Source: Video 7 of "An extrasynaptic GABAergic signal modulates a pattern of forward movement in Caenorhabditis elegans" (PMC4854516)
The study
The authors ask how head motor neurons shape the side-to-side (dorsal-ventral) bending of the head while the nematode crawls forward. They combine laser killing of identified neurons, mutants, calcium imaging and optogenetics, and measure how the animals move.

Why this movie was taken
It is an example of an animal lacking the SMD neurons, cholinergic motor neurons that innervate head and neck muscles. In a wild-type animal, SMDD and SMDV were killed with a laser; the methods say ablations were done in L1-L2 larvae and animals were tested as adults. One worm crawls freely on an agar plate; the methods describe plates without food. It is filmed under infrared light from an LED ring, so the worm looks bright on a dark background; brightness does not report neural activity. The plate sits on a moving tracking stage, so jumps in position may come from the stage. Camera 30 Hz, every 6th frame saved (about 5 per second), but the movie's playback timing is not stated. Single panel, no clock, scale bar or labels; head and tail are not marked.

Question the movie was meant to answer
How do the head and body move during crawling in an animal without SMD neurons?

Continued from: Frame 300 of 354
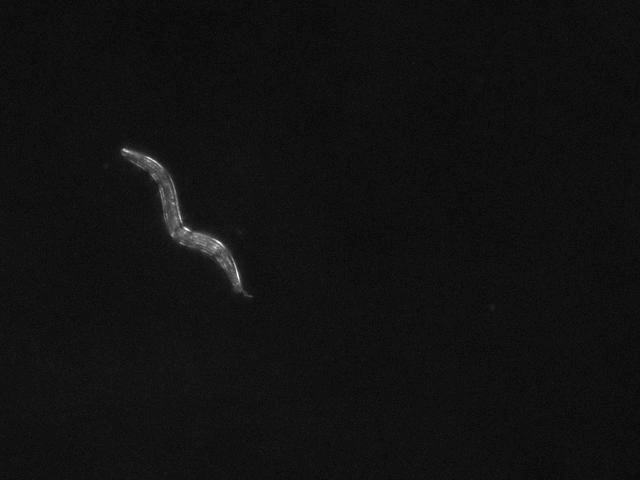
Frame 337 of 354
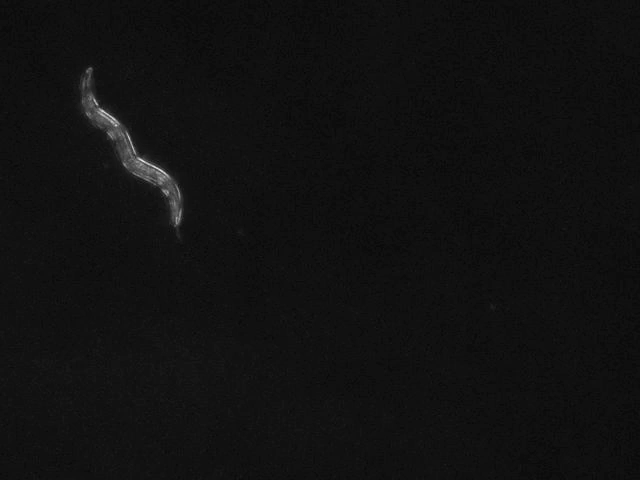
The worm crawls forward, makes a reversal longer than its earlier one, then resumes forward crawling. The agar specks hold still throughout, so this is not stage motion. Forward advance weakens after about frame 312 and turns into backing at 316. By 325 the body has backed up by almost a quarter of its length. The trunk bends stay nearly fixed on the agar while they run headward along the body, and a deep hook forms at the tail as the wave now begins there. Forward movement restarts by 326, and by 337 both ends have passed their earlier forward limit.

In other work, AVA and A-type motor neurons drive backing (PMC5780044). This switch evidently works without SMD in both directions.

The head keeps bending during the reversal. On restarting it bends almost at right angles to the neck, away from the earlier turn (328–332), then swings opposite by 335–337. The trunk does not take up that deep bend: it fades steadily behind the head and is slight by 336, and the axis rotates only slightly. Surviving head motor neurons can thus produce deep flexion, although typical amplitude remains untested.

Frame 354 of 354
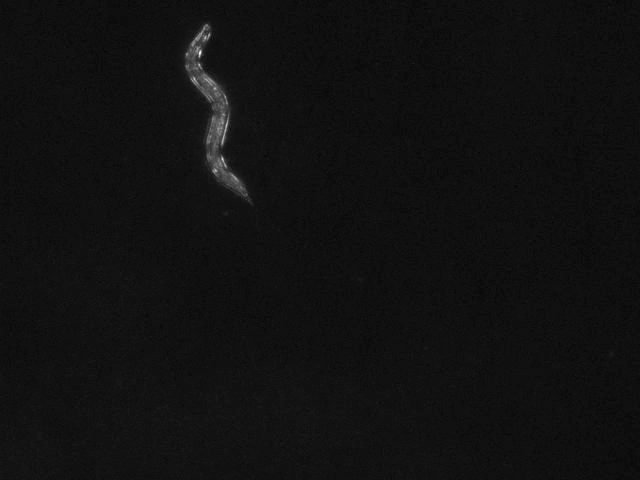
The worm has fully recovered from the reversal, and a regular forward wave refills the trunk from the head. The head bends deeply at 338–340, swings the other way by 343–348, and returns to nearly the 340 phase at 354, giving a cycle of about 14 frames. Measured against the agar specks, both ends advance about 40% of a body length over the interval, close to the earlier pace.

The shallow midbody bends left after the restart flatten by 343, leaving the rear trunk almost straight. The deep neck bend of 340 instead persists, hardly moving on the agar as the hind body slides into it by 354. Depth alone does not explain this, because the still deeper opposite head bend made at the restart has also faded. Relay may depend on forward motor drive, which was probably still recovering then, or may be weaker on the side away from the turn. The axis rotates about 10° to 20° toward the side of the persisting bend.

Across the movie, this animal sustains head swings, trunk waves, turns and two reversals without SMD. In the study's wild-type movie the head swings through about 116° from side to side, against about 79° here, so head bending is roughly a third shallower in this animal. One animal of each kind cannot show how general that is.

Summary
The worm crawls by contracting dorsal and ventral muscles alternately. Bends begin at the head and travel tailward, probably relayed by ventral cord motor neurons with proprioceptive coupling. Without SMD, remaining head motor neurons such as RMD probably drive the head swings.

Head and trunk cycle together about every 13–14 frames (roughly 2.7 s at 5 frames per second), sometimes more slowly (frames 177–202 and 249–271). Between interruptions, each bend stays nearly fixed on the agar while the body slides through it, advancing about three quarters of a body length per two cycles. Time is missing around most stage moves, about a cycle's worth at 44–45, 141–142 and 176–177; measured against the agar, the worm moved forward through all three.

The worm curves slightly at first, runs nearly straight (about 30–97) and then keeps turning to one side. Stronger turns come at 222–243 and 272–299. Eggs were probably laid in the gap at 176–177; the worm then crawls slowly and reverses briefly (203–207, about 10% of a body length). It reverses farther at 316–325, almost a quarter of a body length, and moves forward again by 326. Regular crawling has returned by 354.

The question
Without SMD, the head still swings to both sides, and regular waves still pass tailward and push the animal forward (frames 76–96, 110–123, 253–271 and 340–354). Strong flexion, turning, backing and restarting all remain possible (224, 203–217, 316–337).

Its ordinary head swings are shallow, however. Measured the same way, the head swings through about 79° from side to side here and about 116° in the study's wild-type movie, so head bending is about a third smaller. The loss is concentrated at the front: curvature is about 35% lower in the head, 17% lower at midbody and only slightly lower near the tail. The rhythm also looks slower, about 13 frames per cycle against 8 in the wild type, if both movies were saved at the same rate. SMD is therefore probably needed for full head bending but not for the rhythm or the wave.

The answer rests on one animal of each kind, and completeness of the ablation cannot be checked here.

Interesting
1. Turns accumulate in one direction. The body axis rotates about 250° the same way between frames 1 and 354, although the rate varies. The egg clump lay on the turning side, so the turns are probably ventral. In other work, killing SMDD alone causes ventral circling and killing SMDV alone causes dorsal circling (PMC6010301). This animal could have lost SMDD more completely than SMDV, or it may simply wander. The rotation is certain, the ventral side likely, the cause open. Compare path curvature in SMDD-killed, SMDV-killed, fully ablated and mock-ablated animals, with surviving cells counted afterwards.

2. Some head bends are not passed on. After each reversal, the first bend away from the turning side forms at the head and then fades before or near midbody (by 225 and by 336), even though the second is the deepest of the movie. The next bend, toward the turning side, is relayed fully. Relay thus seems to depend on side or on recovering forward drive, not on bend depth alone. Confidence is low from two events. Image B-type motor neurons and muscle across many restarts, with and without SMD.

3. The amplitude loss shrinks toward the tail. Trunk circuits may restore bend size as the wave travels, rather than copying the head's bend exactly. This is a guess from one pair of animals. Measure curvature along the body in many ablated and control worms, and while acutely silencing SMD.

